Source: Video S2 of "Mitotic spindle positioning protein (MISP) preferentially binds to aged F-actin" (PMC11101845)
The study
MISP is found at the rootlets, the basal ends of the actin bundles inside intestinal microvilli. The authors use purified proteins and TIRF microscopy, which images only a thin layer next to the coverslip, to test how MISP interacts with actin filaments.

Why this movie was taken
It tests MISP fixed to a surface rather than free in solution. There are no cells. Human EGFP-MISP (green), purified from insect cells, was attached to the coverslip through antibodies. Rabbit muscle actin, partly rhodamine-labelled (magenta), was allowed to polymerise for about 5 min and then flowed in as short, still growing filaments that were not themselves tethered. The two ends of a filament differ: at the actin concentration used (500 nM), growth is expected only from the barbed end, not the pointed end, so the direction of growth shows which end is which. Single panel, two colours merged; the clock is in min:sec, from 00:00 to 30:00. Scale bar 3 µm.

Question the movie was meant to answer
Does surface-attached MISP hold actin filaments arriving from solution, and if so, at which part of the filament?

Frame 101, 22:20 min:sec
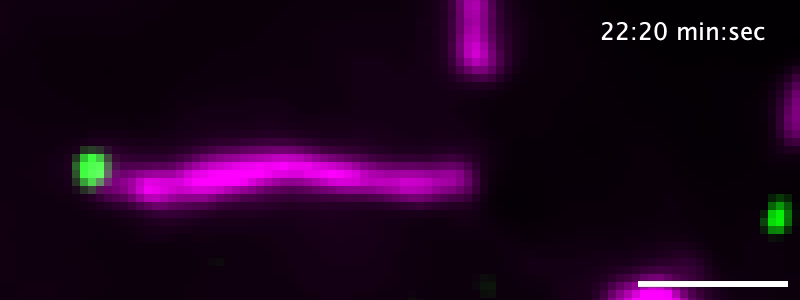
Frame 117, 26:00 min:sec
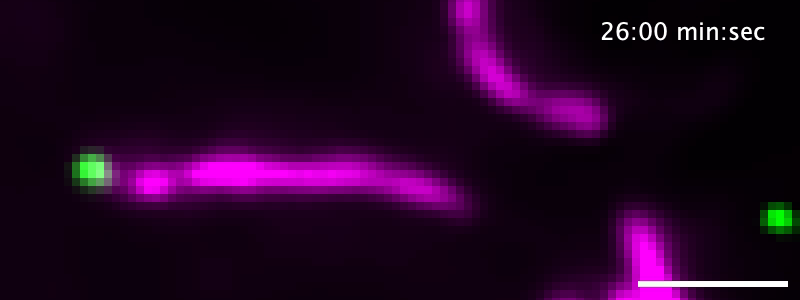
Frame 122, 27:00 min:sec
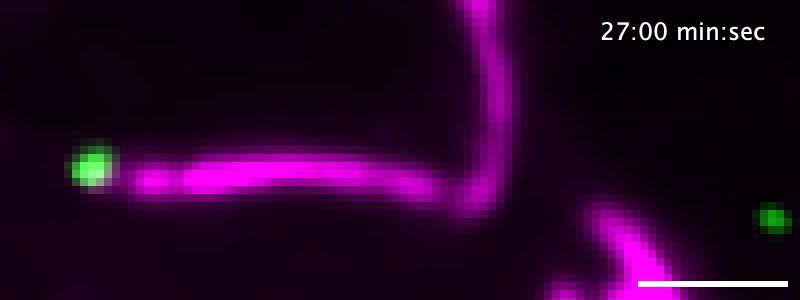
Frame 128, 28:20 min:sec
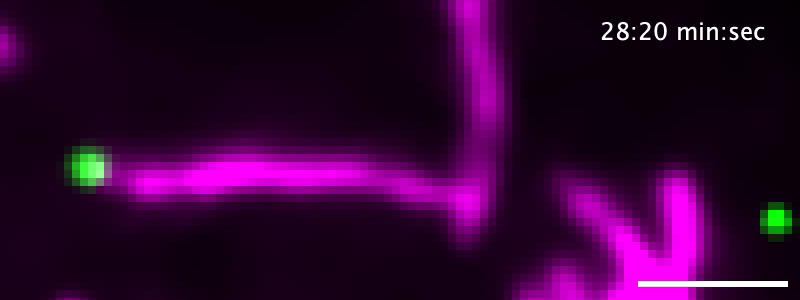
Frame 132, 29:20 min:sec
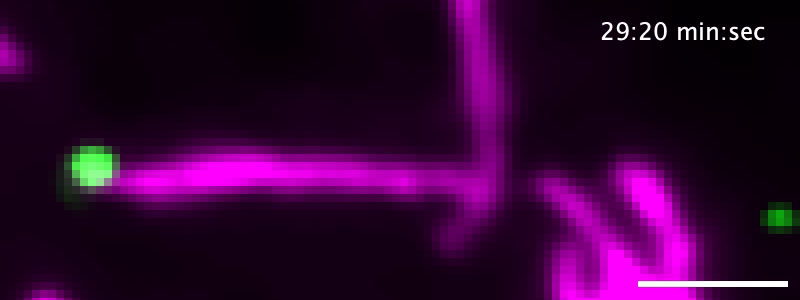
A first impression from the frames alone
Several actin arms splay from one out-of-view focus, like an aster or a fraying bundle. Seen: a single actin end sits at this spot from about 10:00. Around 22:00-23:00 a second bright actin signal appears beside it. From 24:40 a thick arm extends into view, and by 28:00 two arms form a V. At 29:00-30:00 at least three arms fan out from nearly the same base and look brighter than the MISP-held filament. The arms pivot and curve while the base stays put. Inference: one surface site may hold several filaments by the same end with the growing ends outward. If a MISP cluster lies at the base, this would be multivalent gathering of pointed ends, a minimal version of a rootlet. A bundle splaying at its free ends would also fit and is relevant for a bundling protein. The notes treat these arms only as passing neighbours. The main limit is that no EGFP focus can be seen at the base, so an actin aggregate or sticky glass is equally possible.

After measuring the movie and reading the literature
Actin arms fan out at the frame edge
In one place at the edge of one movie, two actin strands form a V and a third emerges nearby, probably because ready-made filaments landed there; MISP is visible at that point in only 1 of the 8 distinct images of the V, and similar fans form without MISP in the paper's other movies.

The tests that would settle the cause cannot be run here: no uncropped raw field, no antibody-only glass, no readout of arm polarity. What follows concerns one structure in one movie.

The fan is real but not quite as described. Actin appears at the lower edge near frame 46. A second bright signal arrives over frames 99-104, a thick arm grows into view, and at 27:40 (frame 125) a second arm completes a V. Lines through the V arms cross between the crop edge and about 0.7 um beyond it in four of four fits. The third arm meets the edge 1.2-2 um to the left, with a dark gap between in 6 of 8 V images; in the last two the gap fills. I therefore claim a two-armed V with a neighbour, not a three-armed aster.

How the V formed matters most. The right arm is absent at 27:20 and about 2 um long at 27:40, too fast for growth. The left arm does not dim, summed red rises, and the local actin step is the largest of the movie. This argues against one bundle fraying and for ready-made actin entering the illuminated layer. The arms are only modestly brighter than the held filament's middle; saturation forbids a filament count.

The first reader saw no MISP at the base. It is absent in 90 of 91 unique images, including all before actin arrived. In frame 125, the image where the V appears, an EGFP spot lies near the crossing, with a fainter one under the third arm. Equal red saturation later gives no green, and 0 of 5 other green-bright frames show it. But it is 1 of 8 V images; it matches the crossing to 0.16 um in two fits and misses by 0.64 and 1.09 um in the others. The chance estimate, 0.0015 to 0.005 per frame, was made after the fact. It could be passing MISP, MISP brought by the landing filaments, or an imaging product.

Controls weaken a MISP-specific reading: both actin-only panels, in Videos S3 and S4, show V or fan foci, though their attachment conditions may differ. No other movie uses surface-fixed MISP.

The paper does not discuss this structure: Fig. 3B ends before it forms and Fig. 3D has no multi-filament class. Its soluble-MISP brooms, with MISP at one end, are the closest known result. Verdict: a real fan, most likely landing and overlap at a sticky or crossing point (about 60%). Gathering of filament ends by surface MISP remains possible, at about 12-15%, and untested.

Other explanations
1. Surface MISP holding two or more filaments near one end, growing ends outward (about 15%). For: the frame-125 spot near the V crossing, a fainter one under the third arm, outward lengthening. Against: green in 1 of 8 V images and 1 of 91 overall; none at the site before actin arrived, although MISP was already on the surface; close match in only 2 of 4 frames with a fitted crossing; no polarity readout; in Fig. 3D pointed-end holding is 71 of 134 events.
2. A parallel bundle with MISP at one end landing from solution, like the brooms of Fig. S3C (about 10%). For: landing and green coincide. Against: MISP was surface-bound, so little is expected in solution; the green is gone in the next image.
3. One existing bundle splaying at its free ends (about 5%). Against: the left arm does not dim and the summed intensity rises.
4. Overlapping filaments with no shared anchor, or residual streptavidin tethering biotin-actin (about 10%). For: separate third base, drifting bases, same shapes without MISP; the Methods list 1% biotin-actin in the general mix and do not say the anchoring assay omits it. Against: the V arms do meet within about 0.7 um of the edge in all four fits. The biotin-actin idea is equally untested.
Separate question, the green itself: brief colour bleed from a very bright transient object, or a denoising product, cannot be excluded because red is clipped; steady bleed-through is.

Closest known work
Nearest: PMC11101845 (source, opened). Fig. S3C and Video S4 show broom-shaped, uniformly growing bundles with MISP at one end. Same: several filaments fanning from one region, abrupt landing, outward growth. Different: soluble 50 nM MISP, larger bundles, strong MISP signal; here MISP is surface-fixed and visible at the base in 1 of 8 V images. Left as new: only a single small fan on a surface-MISP coverslip, cause unknown.
PMC8478941 (passages opened): alpha-actinin/fascin asters in vesicles, and bead asters cited there. Same: arms from a focus. Different: other crosslinkers, confinement or beads.
PMC4543927 (passages opened): Lamellipodin clusters VASP and tethers it to filaments. Same: multivalent tethering. Different: barbed ends, other proteins, no such fan in the passages read.
PMC2538570 and PMC9479110 (search abstracts only): Arp2/3-to-fascin bundles, and fascin bundle shapes. No paper found shows surface-fixed MISP gathering several filaments, but only open PubMed Central papers were searched.

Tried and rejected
Splaying of one bundle: disfavoured on intensity. Base far out of view: rejected for the V. One focus for all three arms: not supported in 6 of 8 V images, open in the last 2. EGFP at the base: absent in 90 of 91 unique images, present in frame 125. Steady red-to-green bleed: rejected. A constant faint MISP spot lifted over threshold by bright green frames: not supported, 0 of 5 other bright frames show it. Peak-based convergence fit: corrupted by saturated plateaus, replaced by a check. Filament counting by intensity steps: not possible, red is clipped and the Fig. 3 data are denoised. Individual arm growth rates: not trustworthy, because arms swing and the threshold measure catches neighbours.

